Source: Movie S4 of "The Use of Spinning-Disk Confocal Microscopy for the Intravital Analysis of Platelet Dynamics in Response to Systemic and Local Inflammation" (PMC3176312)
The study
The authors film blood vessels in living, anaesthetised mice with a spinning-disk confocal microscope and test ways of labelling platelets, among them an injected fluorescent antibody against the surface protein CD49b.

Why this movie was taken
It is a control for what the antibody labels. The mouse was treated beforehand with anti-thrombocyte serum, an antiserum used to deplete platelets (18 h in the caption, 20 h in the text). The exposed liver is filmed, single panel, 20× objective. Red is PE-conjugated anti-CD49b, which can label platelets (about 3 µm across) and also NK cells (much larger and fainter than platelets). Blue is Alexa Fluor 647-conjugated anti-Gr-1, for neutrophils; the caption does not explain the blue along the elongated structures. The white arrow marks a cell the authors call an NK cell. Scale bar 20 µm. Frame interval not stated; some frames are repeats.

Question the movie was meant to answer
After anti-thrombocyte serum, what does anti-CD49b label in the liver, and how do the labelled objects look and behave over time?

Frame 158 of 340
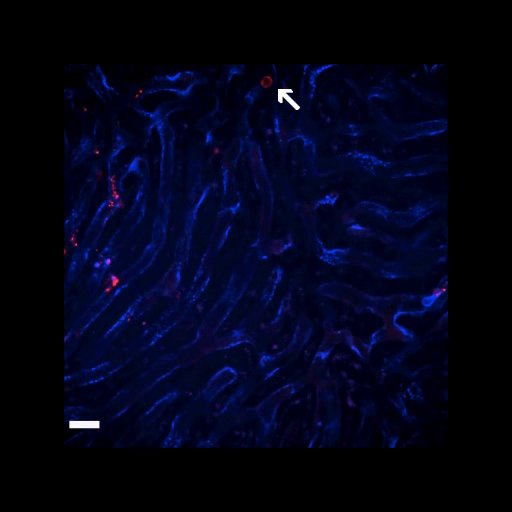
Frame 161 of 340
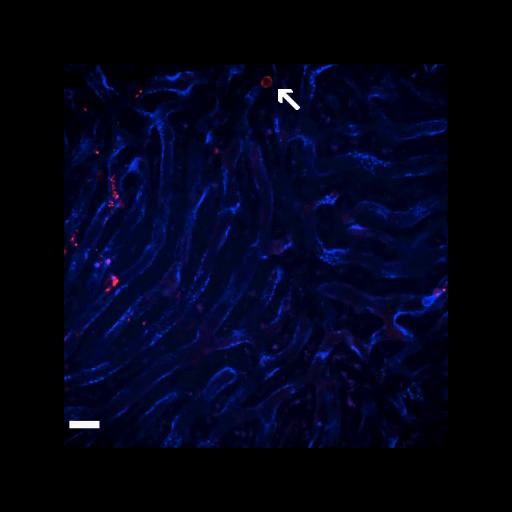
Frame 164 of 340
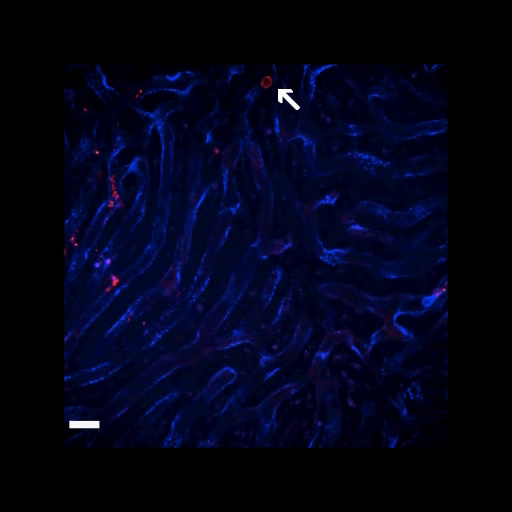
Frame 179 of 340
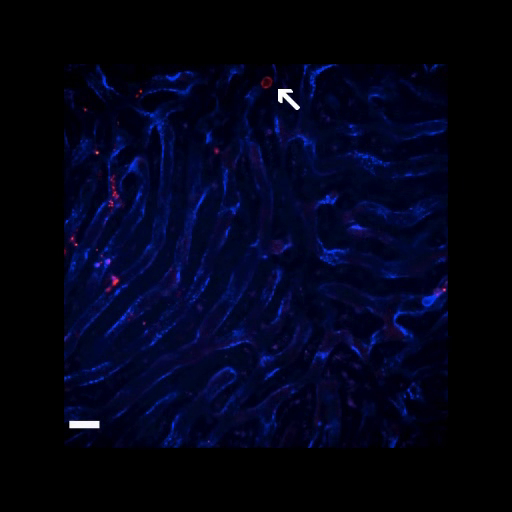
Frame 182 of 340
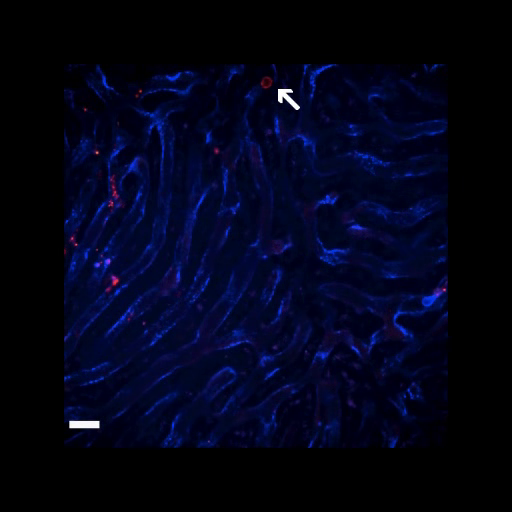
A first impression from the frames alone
A CD49b-positive streak about 25–30 µm long may be too bright for one smeared platelet: a long platelet form or a train is possible. Frames: a slightly curved object, roughly 25–30 µm by 2–3 µm, follows a lumen in one exposure only, and its brightness is comparable by eye to many held dots. Known: motion spreads an object's light along its path, so a platelet smeared over about ten diameters should look much dimmer than the same platelet at rest. Megakaryocytes release long proplatelets, and depletion is expected to stimulate platelet production. Inference: the object may carry more label than one platelet, such as a proplatelet or preplatelet, a file of platelets, a strand-like aggregate or a smeared larger cell. Notes 5 and 11 favoured a smeared platelet and did not compare integrated light. It is a single event, and PE display saturation could hide the true brightness of the dots.

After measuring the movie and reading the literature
A bright platelet streak is probably motion blur
In one mouse given a platelet-removing serum, one red streak about 31 µm long crossed a liver vessel in a single exposure; it holds the light of about four to seven resting dots, more than one ordinary platelet should, but its shape and its brightness per micron fit a small moving clump, so a long platelet-forming strand is not needed, although it is not excluded.

The movie asks what anti-CD49b still labels after platelet depletion. One long red streak in a sinusoid raised the question whether it holds more label than one moving platelet. The deciding tests, raw data and a shorter exposure, cannot be run from this file, and this is 1 event in 57 exposures of one mouse.

What is seen: the streak is real, about 31 µm long and 2-3 µm wide, in one exposure, frames 170-175. No transient of comparable light appears anywhere in the exposures before or after. Its light is about 13,000 display units, against about 2,000 for a median held dot, 3,600 for the largest measured dot and 2,900 for the only other clear mover. A synthetic one-dot smear placed in the same vessel would be detectable but far dimmer; about six dots reproduce the measured light. Gamma correction does not remove the excess. So the first reader's brightness point holds on the displayed scale. Saturated held dots would weaken it: they faded less than the NK cell, so clipping remains possible.

What is inferred: a small clump or short file smeared by flow (about 75%). Both ends are as sharp as for a 3-4 µm object moving about 28 µm; at the typical 150 ms exposure that is about 190 µm/s. In untreated Movie S2, streaks of 25-35 px have nearly the same light per pixel (238 against 244), and 4 of 78 streaks of at least 25 px reach 11,800 units.

Several results go against a simple smear. A single uniform smear fits the profile poorly, and two equal smears fit little better. Only 2 of 613 S2 streaks are at least 40 px, neither as bright. The streak's ratio to held dots is above the S2 90th percentile. LPS Movie S5 has no match. S2's threshold favours bright streaks, and crowding can merge platelets.

A proplatelet therefore remains possible, at about 10%. It would have had to move only 3-4 µm in the exposure yet leave no trace in the next. A squeezed NK cell has nearly enough light but the wrong width.

The nearest opened source is the paper's own Movie S2; proplatelet forms in mouse blood were shown ex vivo. What is left is one bright passing object after depletion. The text and caption say labelled particles were absent, but S4 and Fig. 1C still show some red objects. Strong reduction is the safer wording. Interest is low.

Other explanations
1. Long proplatelet or strand (about 28 µm): about 10%. For: excess light, uneven thickness with a hump, no full S2 match, thrombopoiesis expected after depletion (established knowledge). Against: sharp ends require travel of only about 3-4 µm in the exposure, yet nothing comparable is visible in exposures 27 or 29. Strict exclusion fails because the interval is unknown.
2. One ordinary platelet, smeared: about 6%. Against: expected peak about 15 grey levels and about 2,000 units, measured 186 and about 13,000. For: raw saturation of held dots before resizing would lower the ratio and cannot be excluded; dots lost less light than the NK cell over the movie (2,130 to 1,700, against 10,944 to 4,652), which fits clipped or compressed dots, though black-point subtraction or focus drift would do the same. A large young platelet could be brighter.
3. Smeared or squeezed larger cell such as an NK cell: about 7%. For: similar total light (4,652-10,944 over the movie). Against: the streak is about 2-3 µm wide, the NK cell is a much wider ring.
4. Codec, overlay or splice artefact: about 2%. It follows the lumen and surrounding tissue is unchanged.

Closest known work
Nearest: PMC3176312 (source, opened at passages): Movie S2 has flowing CD49b+ streaks of similar light per length in untreated liver; left as new is only one such event, brighter for its length class, in a depleted mouse. PMC3667798 (opened at passages): elongated, dumbbell and multibodied proplatelets from mouse blood on VWF under shear, about 2-fold more 7 days after 5-FU; same idea of long forms in blood, but ex vivo, resolved shapes, other depletion. PMC7614665 (opened at passages): preplatelets counted in mouse blood with microaggregates excluded, and platelet recovery by 96 h after anti-CD42b; no liver imaging in what was read. PMC6211653 (abstract only): large megakaryocyte protrusions into marrow sinusoids.

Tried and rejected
Display gamma as the cause of the excess: the ratio to the median dot did not fall up to gamma 2.2. Detection failure for a one-dot smear in S4: rejected, a synthetic one is found at threshold 8; at the S2 threshold of 20 it is missed, so S2 is biased to bright streaks. Bleaching of held dots: first-exposure dots are only 2,130. Two overlapping equal smears as the cause of the hump: not supported by the fit. Earlier NK photometry used a wrong centre and was redone. S8 timing gives only playback rate (about 33 frames/s), not S4's interval. My first claim that the streak is fully ordinary in S2 is narrowed: light per pixel matches, length plus total light does not.

